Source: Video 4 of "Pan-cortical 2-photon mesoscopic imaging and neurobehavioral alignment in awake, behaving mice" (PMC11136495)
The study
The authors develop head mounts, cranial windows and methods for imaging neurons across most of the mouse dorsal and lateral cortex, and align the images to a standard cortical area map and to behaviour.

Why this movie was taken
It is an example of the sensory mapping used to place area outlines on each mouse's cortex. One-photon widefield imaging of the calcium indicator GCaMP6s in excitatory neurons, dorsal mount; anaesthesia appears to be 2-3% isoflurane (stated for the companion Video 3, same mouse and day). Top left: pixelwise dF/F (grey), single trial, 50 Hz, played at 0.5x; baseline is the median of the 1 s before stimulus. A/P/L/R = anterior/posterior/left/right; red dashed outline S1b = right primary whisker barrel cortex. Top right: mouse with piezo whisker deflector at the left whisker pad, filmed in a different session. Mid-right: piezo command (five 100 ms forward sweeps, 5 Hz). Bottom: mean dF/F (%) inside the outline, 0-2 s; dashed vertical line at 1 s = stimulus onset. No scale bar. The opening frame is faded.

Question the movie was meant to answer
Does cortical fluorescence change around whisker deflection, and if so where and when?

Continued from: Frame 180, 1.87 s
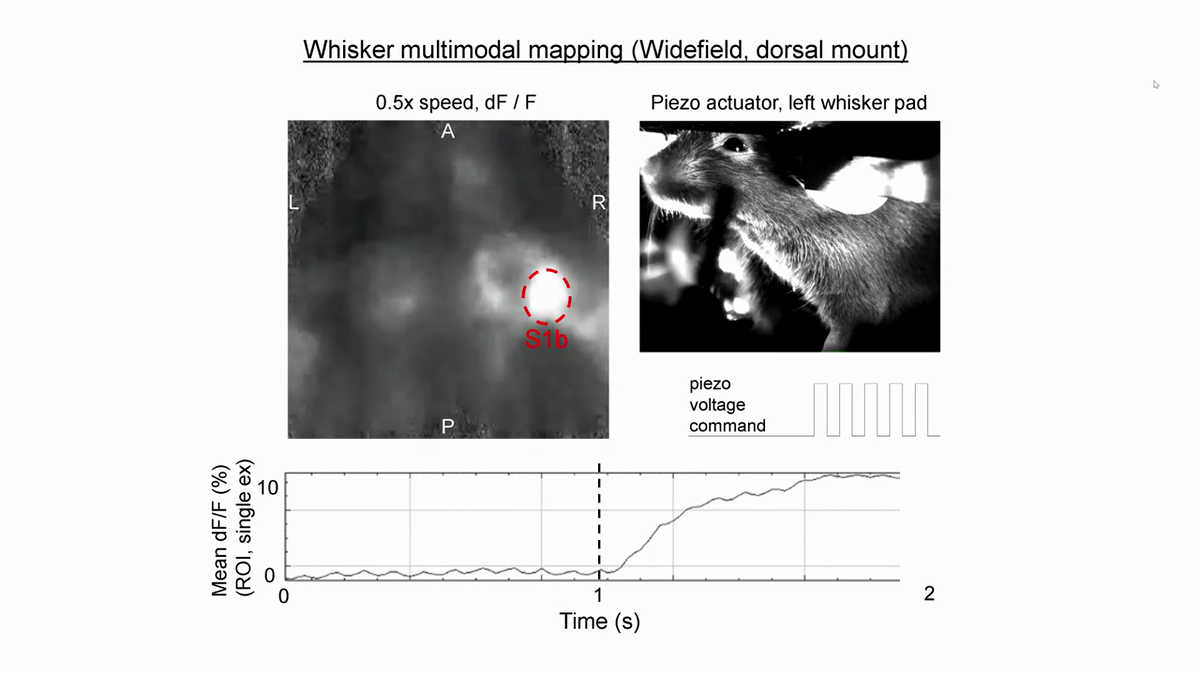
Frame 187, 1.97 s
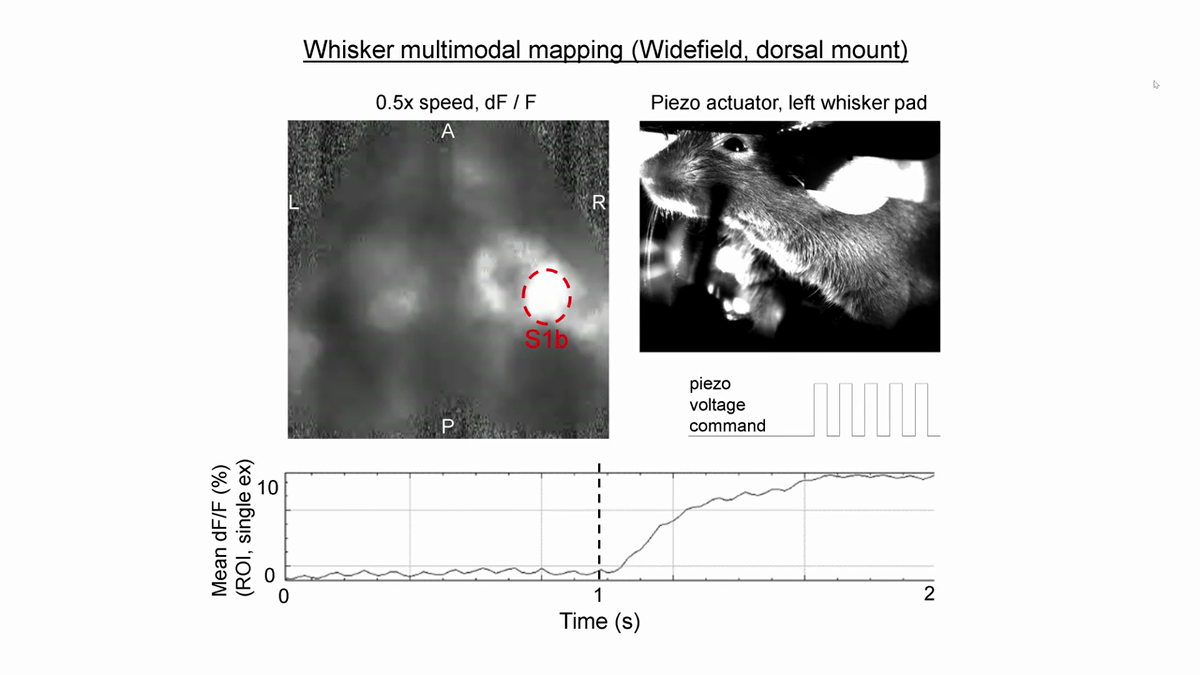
The right barrel cortex still holds its response as the plotted record reaches its end. Mean S1b signal stays near 11%, dipping slightly and recovering within its usual ripple, about 1 s after the onset line. At 5 Hz the last sweep should have ended roughly 0.1 s earlier, so lingering GCaMP6s signal could sustain this plateau without continued firing. The trace ends too soon to show recovery.

Outside S1b, the medial arc and the left-hemisphere focus stay dim at first, then brighten together late in the interval, so recruitment there had not ended. Pulsation could produce this shared rebound, since the S1b ripple also turns upward at the end, although a renewed spontaneous upswing through coupled hemispheres is possible. S1b remains clearly strongest, and the left focus stays weaker and more diffuse, which supports a crossed whisker response with broader, less specific recruitment around it.

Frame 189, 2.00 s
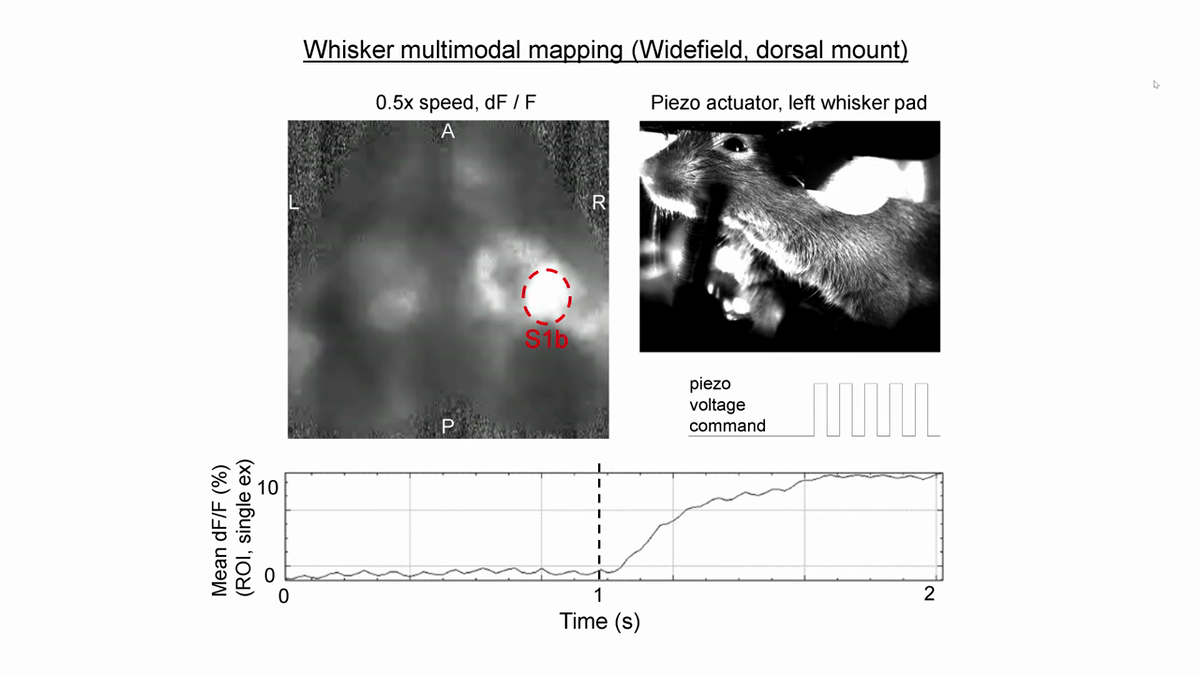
The right barrel cortex holds its response to the end of the record. Mean S1b signal finishes near 11%, and its last upturn is no larger than the ripples before it, so it is probably another pulsation and not a new volley of firing. S1b remains the strongest focus, and the medial arc and weaker left-hemisphere focus do not visibly change. With no recovery recorded, lingering calcium and slow GCaMP6s decay cannot be separated from continued firing.

Taken together, cortical fluorescence does change around whisker deflection. It leaves baseline about 50 ms after the drawn onset line, with S1b, a patch medial to it and a mirrored left patch rising together. Contralateral S1b then outgrows both from about 0.2 s and plateaus from roughly 0.7 s. This fits crossed thalamocortical input amplified by local excitation, with weaker recruitment elsewhere. One trial cannot exclude a coincident spontaneous wave under isoflurane; repeated trials, and trials with sound but no whisker contact, would test that.

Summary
Deflecting the left whiskers excites trigeminal endings. From other work, their signals cross in the brainstem and reach right barrel cortex (S1b) through the thalamus. Excitatory neurons fire there, calcium enters and GCaMP6s brightens.

The fade-in (0-0.20 s) holds one sheared picture still, so it says nothing about activity over time. From 0.28 s to 1.05 s, S1b stayed within about 1% of baseline with a small regular ripple, while pale anterolateral zones persisted and then faded before the stimulus. By 1.16 s, about 0.12 s after the onset line, S1b had reached nearly 3%, and a patch medial to it and a mirrored left-hemisphere patch had risen with it. By 1.23 s, S1b was a compact focus at about 6%. It climbed to 9-9.5% at 1.49 s and about 11% by 1.74 s, then held to 2.00 s, with a weaker medial arc, a weaker left focus and a growing right posterolateral patch. The plateau probably combines fewer spikes per sweep with slow GCaMP6s decay. The record ends before recovery.

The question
Yes, fluorescence changes around whisker deflection. S1b leaves baseline about 50 ms after the onset line and rises far above its earlier ripple. Frames 0.28-1.05 s show the baseline, 1.16 s the first rise in three foci, 1.23 s the compact barrel focus, and 1.74-2.00 s the plateau. S1b ends clearly strongest, with weaker activity medial to it, posterolateral to it and in the left hemisphere.

The movie answers that a change occurred, and where it was strongest, clearly. It answers timing and cause only partly. The drawn onset line is uncertain by about 50 ms, the command display runs ahead of the trace, and 50 Hz sampling cannot show whether S1b led. One anaesthetised trial cannot exclude sound, blood flow or a coincident spontaneous wave: in the same mouse's visual session (Video 3), central cortex brightened in both hemispheres without any whisker stimulus.

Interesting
1. The left-hemisphere focus mirrors the patch medial to S1b, not S1b itself, and both rise within one or two camera frames of S1b (1.16 s, 1.23 s). The medial region, perhaps trunk or limb somatosensory or parietal cortex, may be coupled across the midline, or vibration may have reached the body. Confidence is high for the position and low for the area and cause. Trials without whisker contact, area mapping and callosal silencing would test this.

2. S1b gains about half its final signal by 0.2 s after the onset line, before most of the second sweep, and the climb slows during the later sweeps. Adaptation and inhibition could explain this, as could sensor dynamics or blood absorption. Confidence is high for the shape and low for the mechanism. One-sweep and five-sweep trials with electrode recordings and haemodynamic correction would separate these.

3. The ripple runs at about 11 cycles per second before the stimulus and about 12 afterwards, strongest in paired patches anterior and medial to S1b and nearly absent posteriorly. A different mouse's whisker session (Video 7) ripples at about 8.5. An uneven pattern and a rate that differs between animals favour arterial pulsation over lamp flicker, although 11-12 is fast for a mouse under 2-3% isoflurane (about 500-590 beats per minute at 1.5%, PMC8558381). Confidence is moderate. Simultaneous ECG and calcium-independent reference imaging would decide.

